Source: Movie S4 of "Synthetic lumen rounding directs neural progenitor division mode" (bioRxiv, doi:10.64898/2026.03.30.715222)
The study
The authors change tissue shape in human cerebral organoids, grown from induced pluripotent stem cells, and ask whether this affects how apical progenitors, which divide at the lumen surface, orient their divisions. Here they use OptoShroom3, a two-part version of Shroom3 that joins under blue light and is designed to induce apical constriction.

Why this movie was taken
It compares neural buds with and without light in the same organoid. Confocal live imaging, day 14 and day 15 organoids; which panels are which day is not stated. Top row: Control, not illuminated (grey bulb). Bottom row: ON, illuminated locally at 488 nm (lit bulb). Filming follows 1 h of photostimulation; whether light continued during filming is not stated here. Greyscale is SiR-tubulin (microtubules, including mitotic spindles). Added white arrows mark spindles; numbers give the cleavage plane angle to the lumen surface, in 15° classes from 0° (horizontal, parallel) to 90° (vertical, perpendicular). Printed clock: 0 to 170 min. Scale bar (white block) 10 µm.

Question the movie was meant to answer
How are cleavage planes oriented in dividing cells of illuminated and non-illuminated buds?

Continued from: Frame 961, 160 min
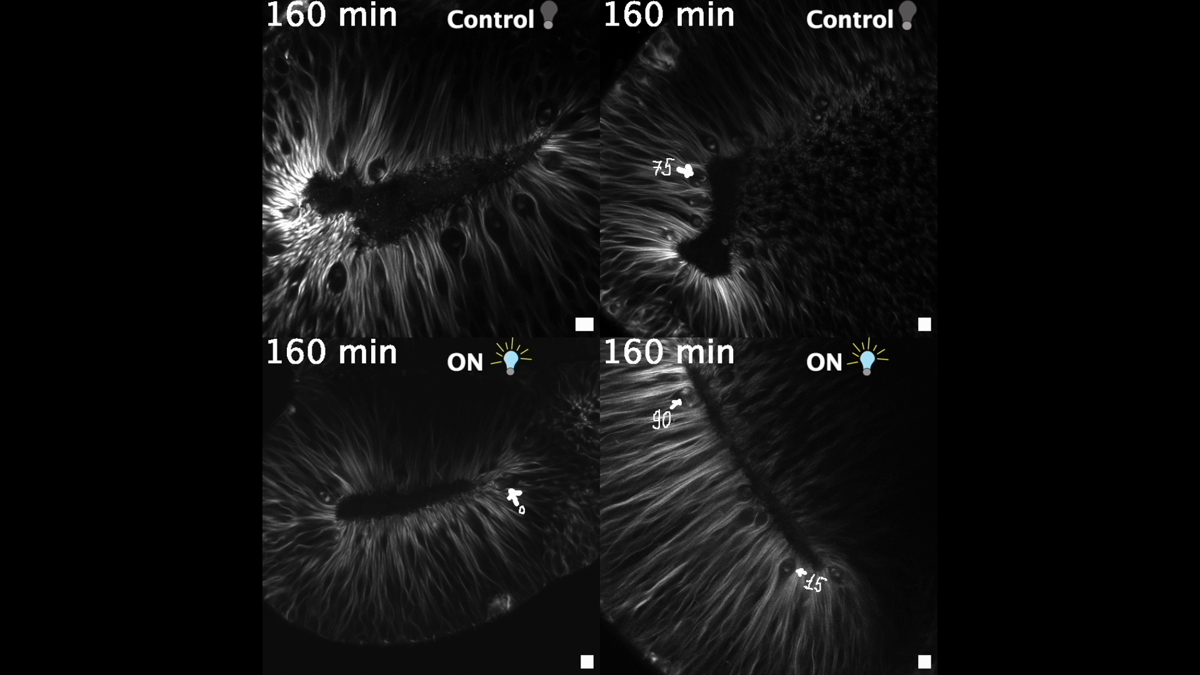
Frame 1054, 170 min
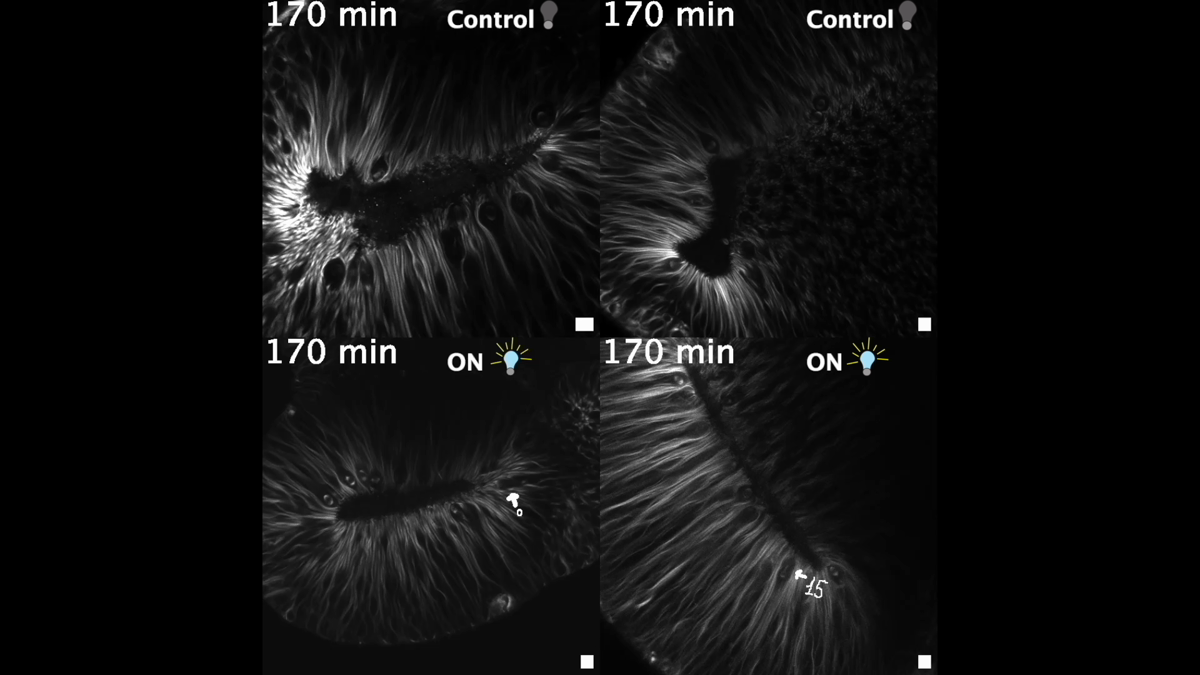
Apical progenitors in the illuminated buds carry their low-angle divisions to the end: the 0° and 15° cells at the lumen ends keep their marks and are now stretched along the radial axis, the 15° cell with tubulin near its basal pole and a faint strand toward the lumen, consistent with late mitosis. Several rounded cells with paired tubulin foci now line one end of the first illuminated lumen, where intact bundles stood at 160 min. The rest of that bud stays in register, so a bud-wide focal shift is unlikely, but a local one could reveal several mitotic cells at once. The second illuminated bud's 90° mark and the control's 75° are gone, each leaving a bright tubulin arc at the lumen, probably a midbody.

In the first control bud, the former 90° cell has become two narrow profiles side by side, parted by a tubulin line ending in a loop at the lumen: a vertical division completed. Across from it, an elongated progenitor rounds up around a central tubulin focus, while its large neighbour narrows and regains internal strands, possibly leaving mitosis.

Across the movie, counting each followed cell once, 16 of 18 control divisions are scored 75–90°, against about 5 of 19 illuminated ones; about seven illuminated divisions are at 30° or below, against one control. Light-induced constriction could therefore broaden spindle orientation, but few buds, overlapping angles and sharp lumen curvature leave this movie suggestive rather than conclusive.

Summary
Each bud is a pseudostratified neuroepithelium in which apical progenitors divide at a lumen. SiR-tubulin shows interphase progenitors as long radial microtubule bundles. Cells entering mitosis become rounded, tubulin-poor profiles beside the lumen, with tubulin foci and then two-poled spindles inside. Rounding and spindle assembly can fit within about 10 min, and the cells that can be followed reach late mitosis roughly 30–70 min after rounding. In the first control bud, a flask-shaped cell at 100 min had a spindle by 110, was scored 90° at 130–150, stretched its spindle along the lumen by 140, and by 170 min was two profiles side by side with a tubulin loop at the lumen.

Divisions continued throughout. Control planes were mostly 75–90°, with one 45° (80–100 min) and one 0° (120–140 min). Illuminated planes ranged from 90° to 45° until 60 min, then reached 15° and 30° at 70–80 min, 0° and 15° by 90–100 min, and 0° and 15° again at 160–170 min. The outcomes differ visibly: 90° cells split into side-by-side halves in both conditions (illuminated flank, 80 min; control flank, 90 min), whereas an illuminated 15° cell formed two stacked halves joined by a midzone bundle at 110 min. Followed cells kept one class throughout, but this may be one angle assigned per division; in one cell later scored 30°, the poles appeared to turn by roughly 60° just before scoring. OptoShroom3 is designed to constrict apices, but constriction itself is not visible here; a companion film shows the first illuminated lumen already slit-shaped when its light hour began.

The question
The movie answers it descriptively. Non-illuminated progenitors divided mainly with vertical or near-vertical planes (90°, 90° and 75° at 40 min; 90° at 140 min), with one 45° and one 0° exception. Illuminated progenitors spanned the whole range: 75°, 60° and 45° at 40 min, 0°, 15° and 30° at 100 min, and 0° and 15° at 170 min. Counting each followed cell once, 16 of 18 control divisions were 75–90°, against about 5 of 19 illuminated ones; about seven illuminated divisions were at 30° or below, against one control division. This fits light broadening orientation toward horizontal. However, there are only two buds per condition, cells within a bud are not independent, many rounded cells are unscored, and no orientations before light or light-only control are shown, so cause is not established.

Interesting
1. Low-angle divisions gather at lumen ends in both conditions (control 0° at 120–140 min; illuminated 0° and 15° at 170 min). Curvature may tilt spindles, or blur the reference surface. Confidence is moderate: two illuminated 15° divisions lay on a straight stretch, and several control cells beside a sharp lumen corner were 75–90°. Test: measure 3D spindle angle against local curvature with and without light.

2. Every illuminated division at 30° or below was first marked 70 min or more into filming. In MDCK cells OptoShroom3 apices start to re-expand about a minute after light ends (PMC9474505), so if filming was in the dark, a lasting tissue or cortical change would be needed. Continued light, or late sampling by chance, would also explain it. Confidence is low. Test: film apices and spindles together with light on, off and pulsed.

3. Neighbouring progenitors appear rounded in groups, along one end of the first illuminated lumen and one flank of the first control at 170 min. This could mean locally coordinated mitotic entry, SiR-tubulin slowing mitotic exit, or a local focal shift. Confidence is low. Test: track volumes with a histone reporter and no tubulin drug.

